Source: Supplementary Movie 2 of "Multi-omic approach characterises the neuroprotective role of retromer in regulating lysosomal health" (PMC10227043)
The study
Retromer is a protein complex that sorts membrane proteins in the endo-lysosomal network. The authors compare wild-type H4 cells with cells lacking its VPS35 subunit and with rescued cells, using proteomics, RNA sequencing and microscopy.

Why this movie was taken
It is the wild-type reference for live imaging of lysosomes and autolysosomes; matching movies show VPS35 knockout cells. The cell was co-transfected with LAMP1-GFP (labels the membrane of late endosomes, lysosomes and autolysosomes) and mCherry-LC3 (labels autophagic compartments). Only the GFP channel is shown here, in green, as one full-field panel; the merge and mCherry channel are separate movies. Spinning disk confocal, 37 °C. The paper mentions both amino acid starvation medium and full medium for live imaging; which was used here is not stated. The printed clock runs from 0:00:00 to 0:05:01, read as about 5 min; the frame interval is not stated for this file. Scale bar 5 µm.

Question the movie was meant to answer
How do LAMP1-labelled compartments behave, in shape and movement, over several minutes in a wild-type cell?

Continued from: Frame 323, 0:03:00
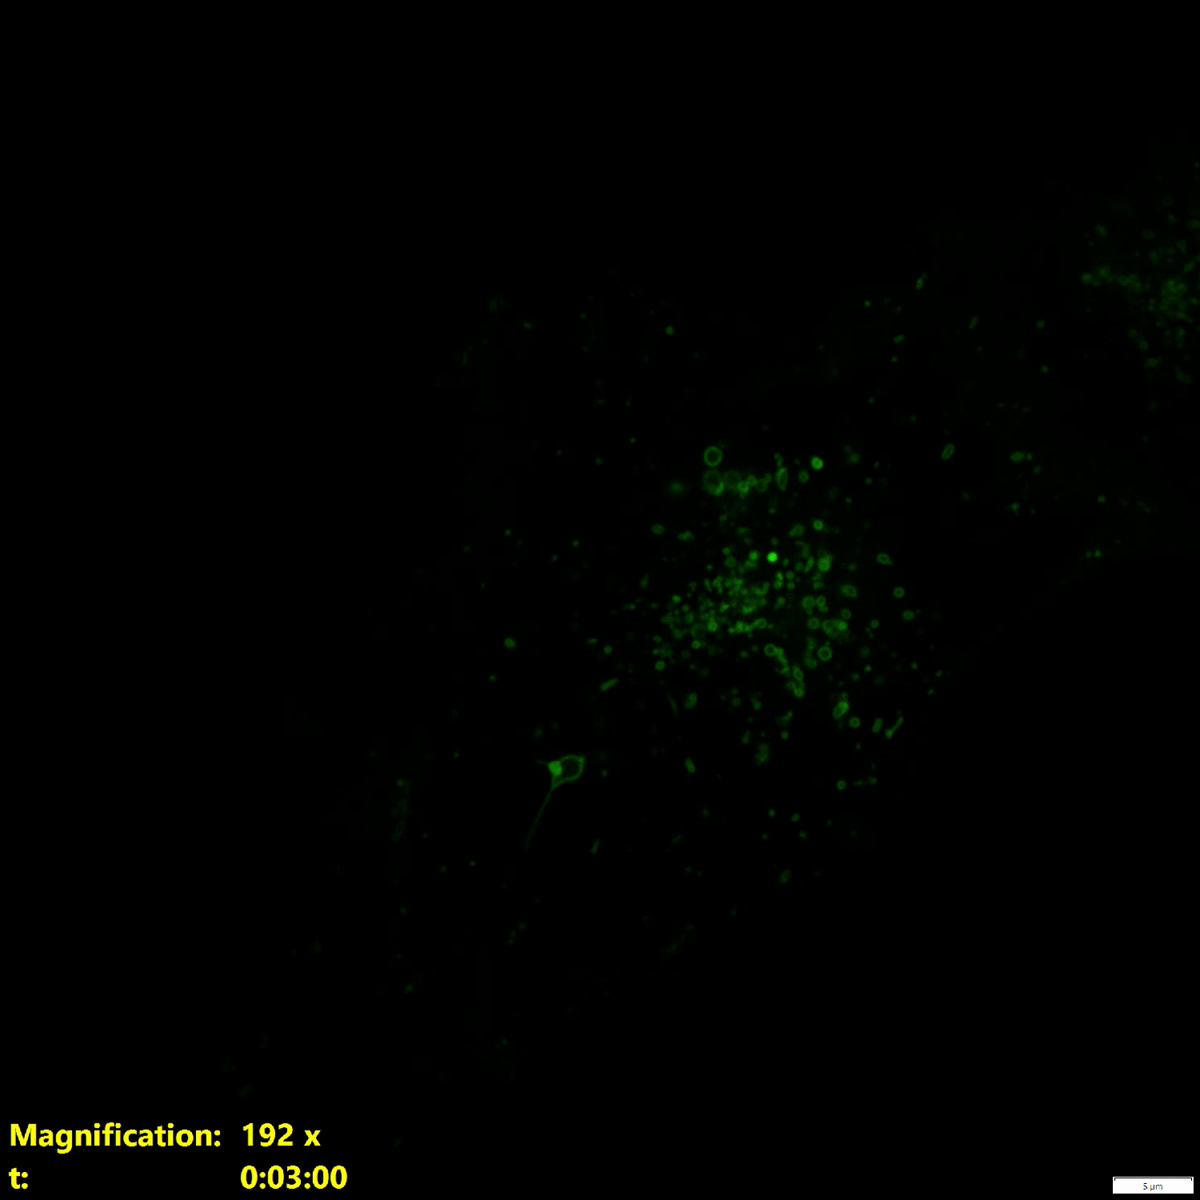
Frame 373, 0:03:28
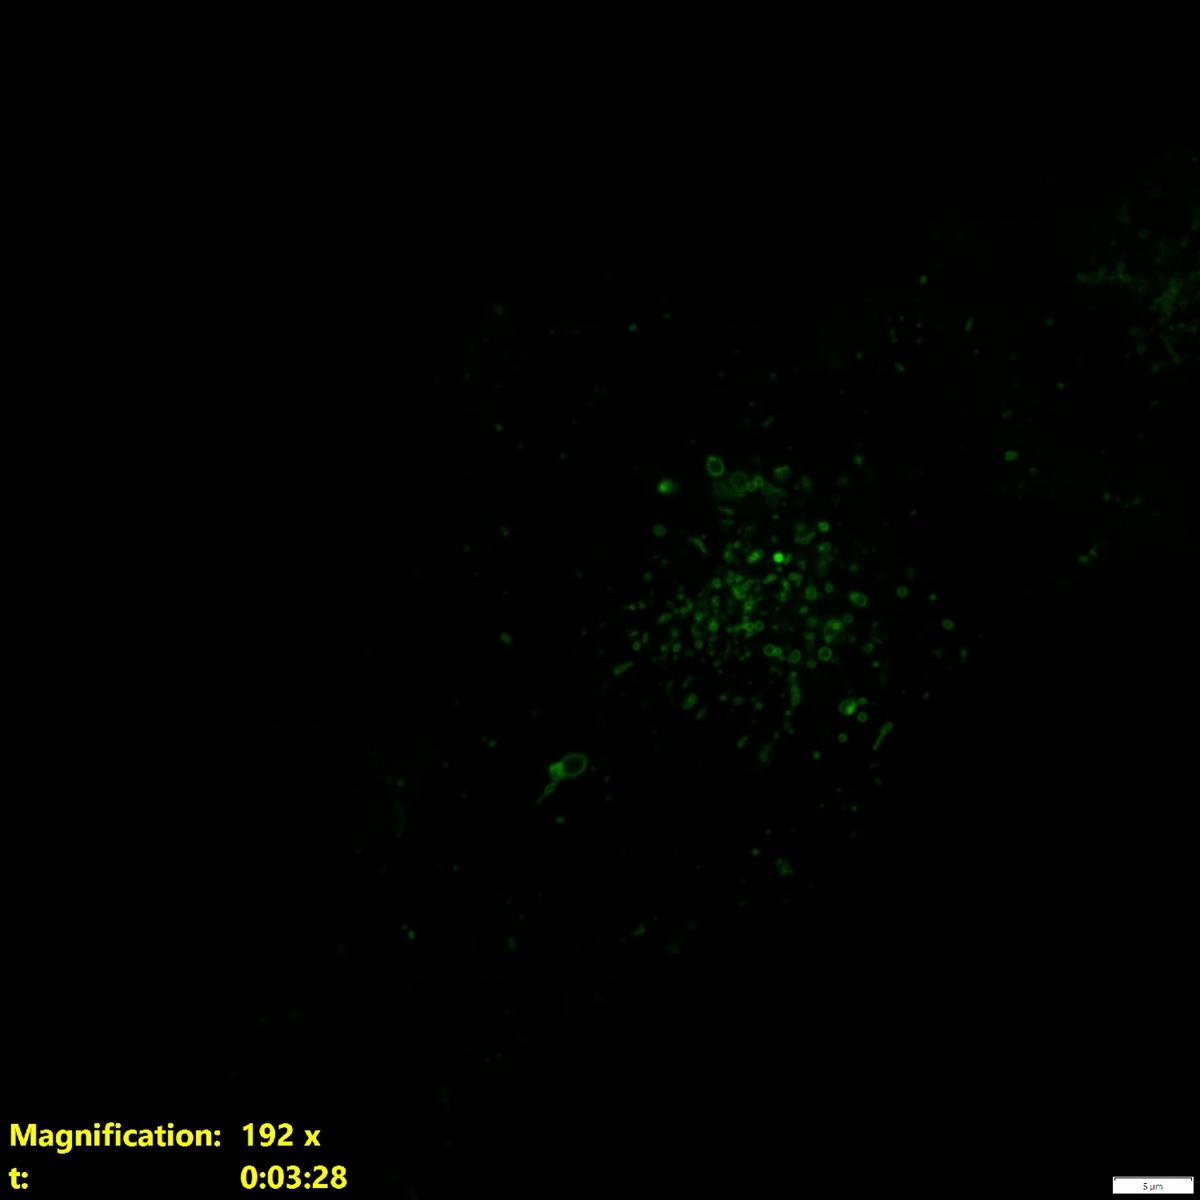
The wild-type cell loses the outward pull on the large vesicle in two stages. The tubule first shortens from about 5 to 4 µm by 3:14 while swinging toward the vesicle's long axis. The short spur beside it lengthens to nearly 1.5 µm by 3:08, then is gone by about 3:11. Tubule, bulb and vesicle then lie nearly in line, with the vesicle drawn out, so the remaining motor or anchor probably still bears load. Near 3:19 the tubule snaps back to about 2 µm within roughly a second and becomes visibly thicker, then lengthens by about half a micrometre. Membrane tubes widen as tension falls, so release at the tip with membrane left in the stub fits better than scission; no free segment is resolved.

The capped vesicle brightens by 3:28, its cap on the peripheral side, supporting a return to focus. At the cluster's lower outer edge, a ring gains a bright LAMP1-rich side by 3:04 that persists, perhaps a docked lysosome or rotation of an uneven membrane. The brightest clustered compartment moves under 0.5 µm, so anchoring continues.

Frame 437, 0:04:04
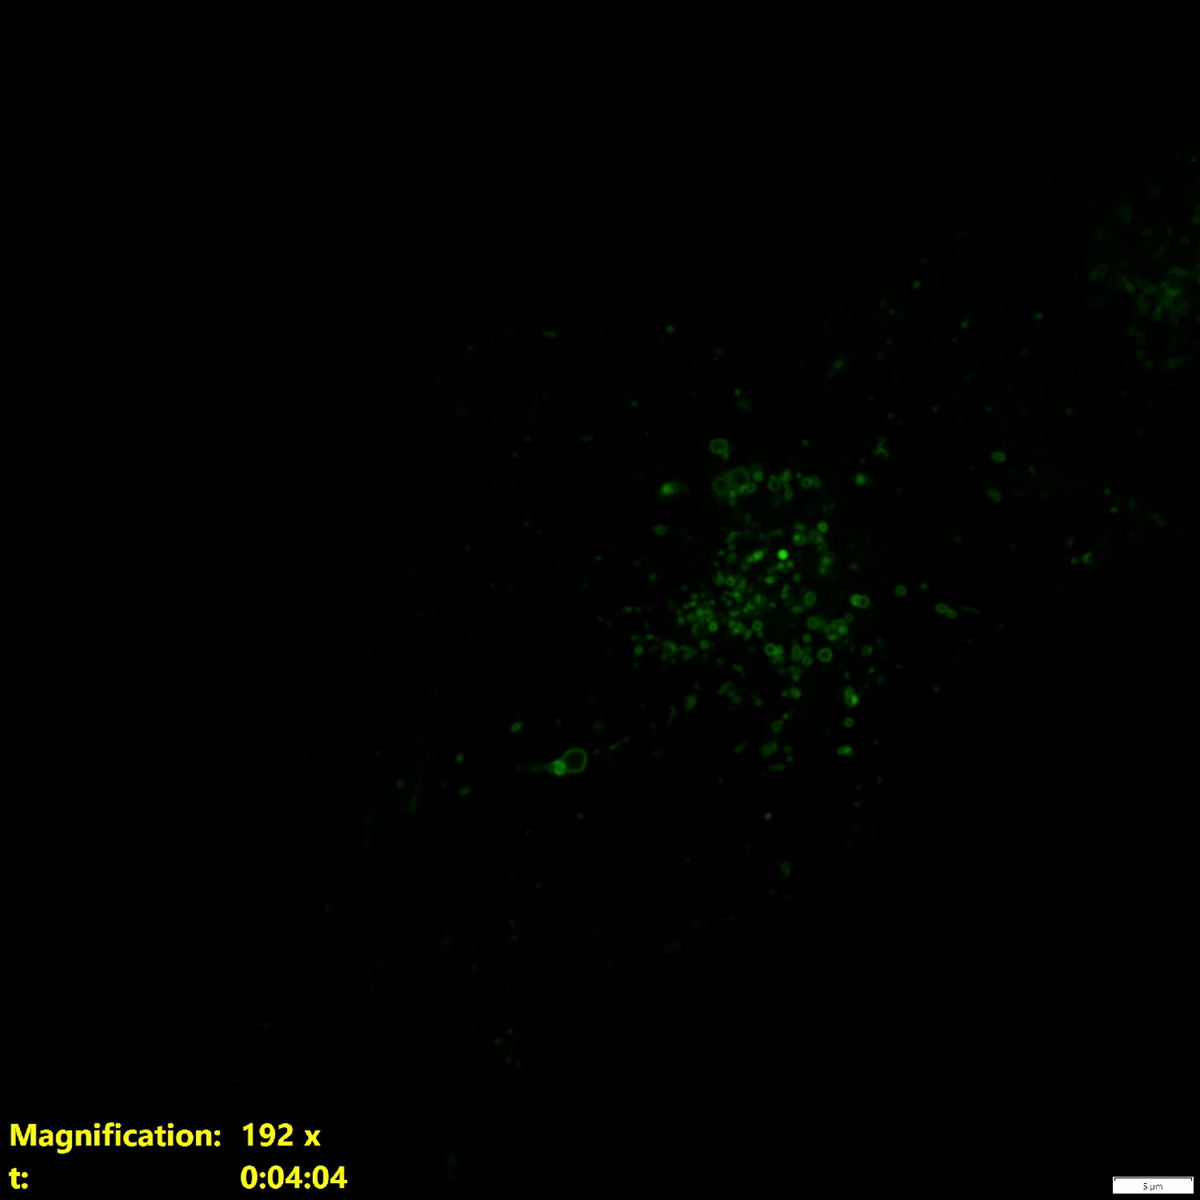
The wild-type cell takes back the large vesicle's thickened stub and pulls a thinner tubule from the same bulb in a new direction. The stub holds until about 3:34, swings and shortens by 3:40 and is nearly gone by 3:46. The new extension already shows faintly beside it from about 3:40, so the two overlap. It reaches about 2.5 µm, turned roughly 60° from the old one but still leading away from the cluster. The bulb is thus a recurring tubulation site, and its motors have probably engaged another microtubule. The companion recording shows clear LC3 in this extension where LAMP1 is faint, unlike the long early tubule, so it may carry autolysosomal content. No scission is resolved.

The fainter peripheral thread spreads into a fork from about 3:35 and looks Y-shaped near 3:48. By about 4:00 only separate pieces remain, so it may have broken up, though loss of focus could contribute.

Above the cluster, a ring drifts about 1 µm outward, mostly before 3:40. The capped vesicle moves about 1.4 µm outward by 3:44, waits, then returns by 4:00, its brightness varying with focus. On the outer edge, two touching rings keep distinct lumens, favouring docking. The brightest clustered compartment stays anchored.

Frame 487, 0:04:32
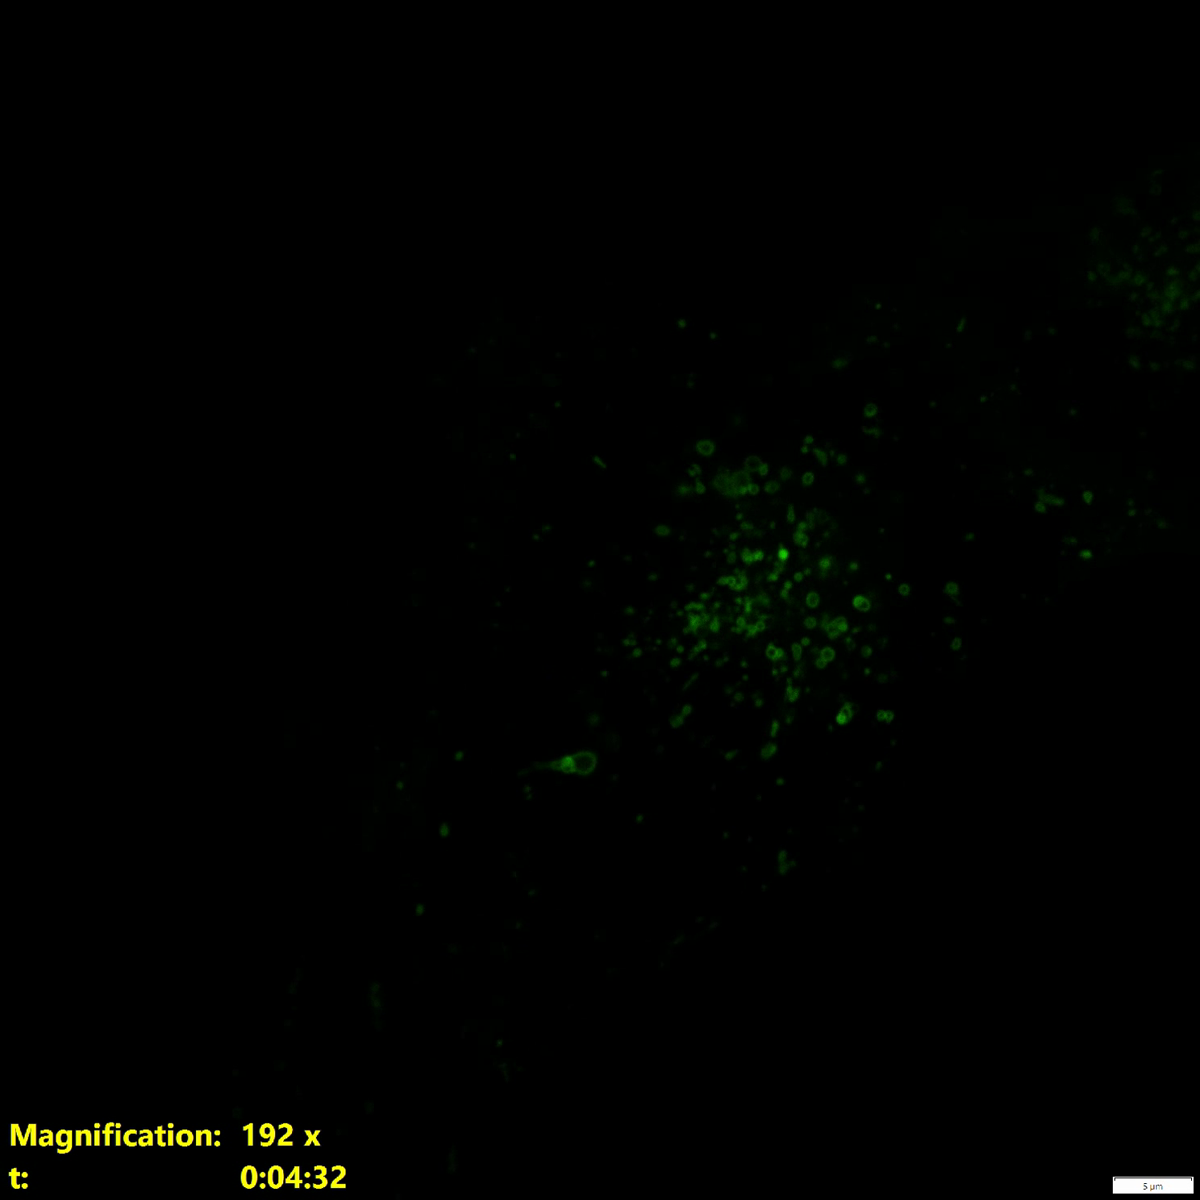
The wild-type cell keeps a modest pull on the large vesicle without lengthening its new tubule much. The tubule stays near 2.5 to 3 µm on the same line, while the vesicle ends drawn out into a teardrop with the bright bulb at its neck. A motor or anchor at the tip is probably balanced by membrane tension; no scission is resolved.

Beyond the cluster's outer edge, the tailed compartment probably turns and stretches into a thin rod over 2 µm long by 4:13. Separate compartments lie nearby from 4:18, so fission is possible, but new arrivals could look the same.

At the lower outer edge, the ring with a bright side moves about 1 µm outward by 4:18, then stops, its bright side still attached. Next to it, two small lysosomes approach from about 2 µm at 4:22 to contact by 4:32, consistent with docking. The touching rings I called docked now appear as one ring with a bright side, so overlap or late fusion is possible. The brightest clustered compartment stays anchored.

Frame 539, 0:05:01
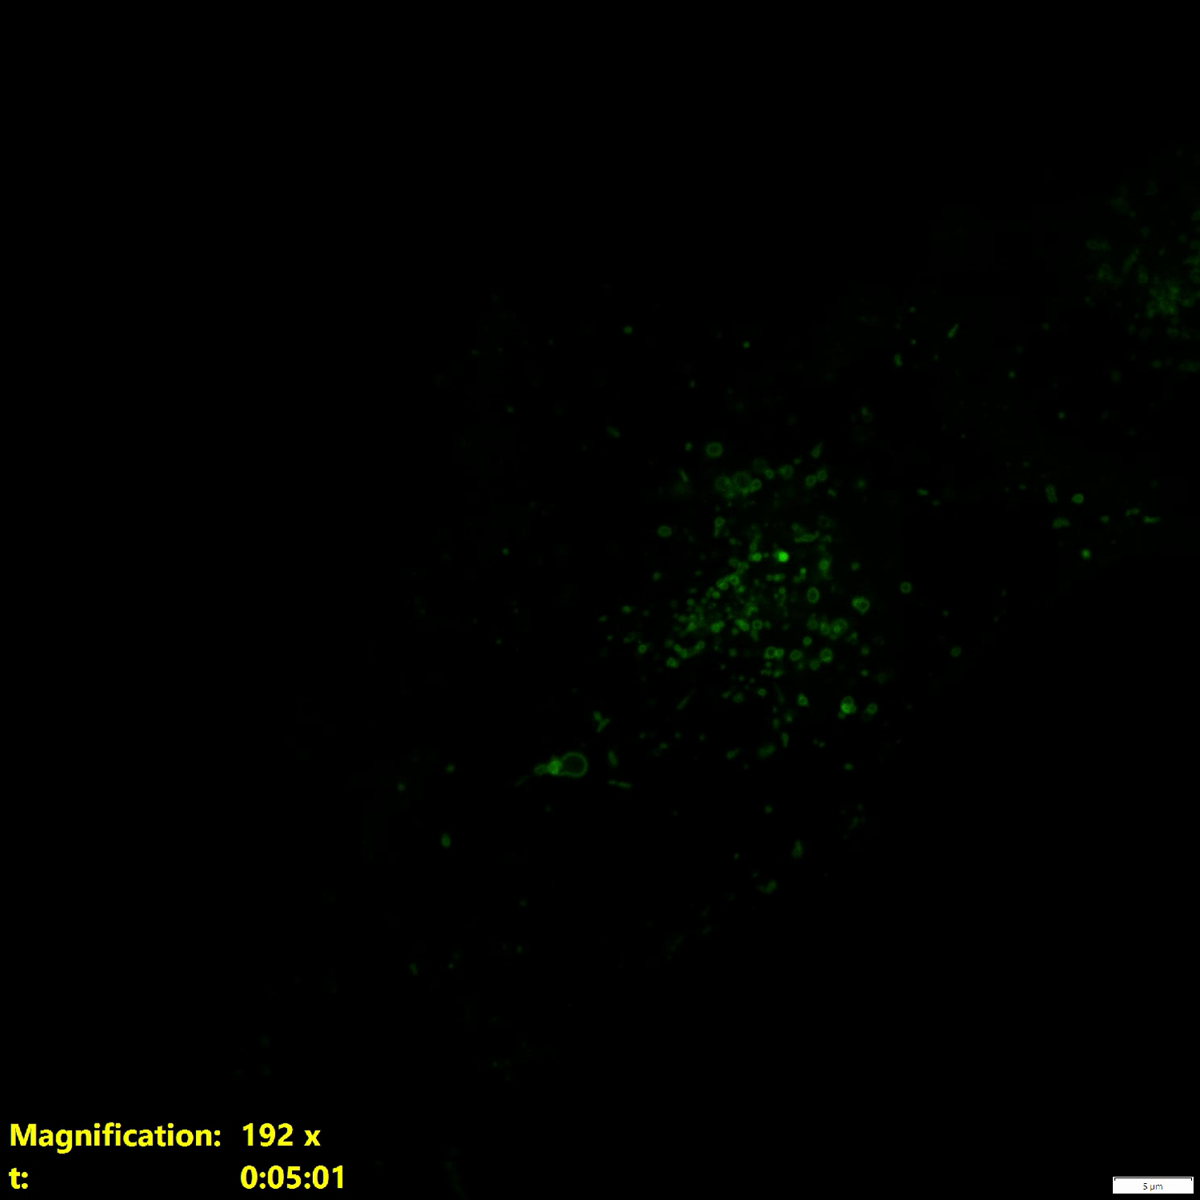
The wild-type cell splits the pull on the large vesicle's tubule, then loses one branch. From about 4:41 the tubule's outer part forks into two faint arms, each a little over 1 µm, that diverge until about 4:53. Two motors on different tracks could draw them from one neck. By 4:56 the arms have come together into a single thread, and by 5:01 the bright bulb has a second LAMP1-rich bead beside it with the thread beyond, still 2 to 3 µm long overall. The lost arm's membrane may have pooled in that bead, or a docked lysosome may be adding to it; no scission is resolved. The vesicle has meanwhile changed from teardrop to round by about 4:46. At least three short rods now lie within about 3 µm on its cluster side, but their origin is unclear.

At the lower outer edge, the two small touching lysosomes give way to one ring by about 4:46, so fusion or departure of one is possible. The nearby ring with a bright side shifts only about 0.6 µm, and the brightest clustered compartment remains anchored.

Over five minutes, this wild-type cell combines an anchored cluster, intermittent runs and repeated, mostly reversible tubulation; completed lysosome reformation is not demonstrated.

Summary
The wild-type cell keeps LAMP1-positive late endosomes, lysosomes and autolysosomes in a dense central cluster surrounded by sparser, more mobile ones. In other work, dynein and kinesin position these compartments, and lysosomes reform from autolysosomal tubules. Here most of the cluster stays anchored: its brightest compartment drifts only about 1 µm in five minutes. Outside it, rings and rods pause, then run inward, outward or along the cluster's edge, some briefly near or above 1 µm/s (1:24–1:28, after 2:10).

One nearly stationary autolysosome, about 1.5 µm across and filled with LC3 in the companion recording, repeatedly tubulates. Its tubule grows from 5 µm to about 10 µm (0:18–1:18), recoils at 1:26–1:28, slips at 1:54, regrows by 2:05, collapses at 2:07–2:09 and is gone by 2:18. Arms then form on two sides (2:25–2:48), the inward one behind a lysosome that touched the bulb and moved off. The inward arm is lost; the outward one snaps back near 3:19 and is nearly gone by 3:46. A tubule in a new direction shows from about 3:40, forks at 4:41–4:53 and remains as a short extension at 5:01. Motor pull against membrane tension probably explains these cycles. No scission is resolved.

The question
LAMP1 compartments in this cell are mostly rings under about 1 µm, dots and short rods, a few drawn into tubules. Most clustered ones stay anchored, while others move in short, stop-and-go runs. The movie answers the question partly. Shape and clustering are clear at 0:00, 1:57 and 5:01; tubulation is clear at 0:53 (about 9 µm), 1:57 (shortened), 2:48 (two-sided) and 4:44 (forked). Individual histories in the cluster, and any fusion or fission, remain unresolved. LAMP1 alone cannot tell autolysosomes from lysosomes; the companion LC3 recording does so for the tubulating vesicle. The medium is unstated, and one well-seen cell in one focal plane cannot define the wild-type range or a VPS35 effect.

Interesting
1. The autolysosome's tubule grows slowly (0.2–0.4 µm/s) but recoils at 2 µm/s or more (1:26–1:28, 1:54, 2:07–2:09, 3:19). This could mean motor pulling followed by tip release. I am confident of the asymmetry, moderately of the mechanism. Imaging microtubules and KIF5B with LAMP1, with acute motor inhibition, would test it.

2. The bright bulb at the vesicle's neck persists or re-forms through several tubules, and arms leave it in opposite directions (2:48). It may be a membrane reserve and motor-recruiting domain; the vesicle shows no obvious lasting shrinkage. Confidence is moderate, since a docked lysosome remains possible. Super-resolution imaging with clathrin or PI(4,5)P2 markers, plus bleaching of the bulb to test membrane continuity, would help.

3. A vesicle above the cluster keeps a LAMP1-rich cap that shifts around its body (clear at 1:57). In the companion recording LC3 is brightest in the body, beside the cap, so the body is probably an autolysosome and the cap a membrane domain or a docked lysosome. Confidence in the cap is high, in its identity low. Correlative electron microscopy and a lumenal dye would distinguish them.

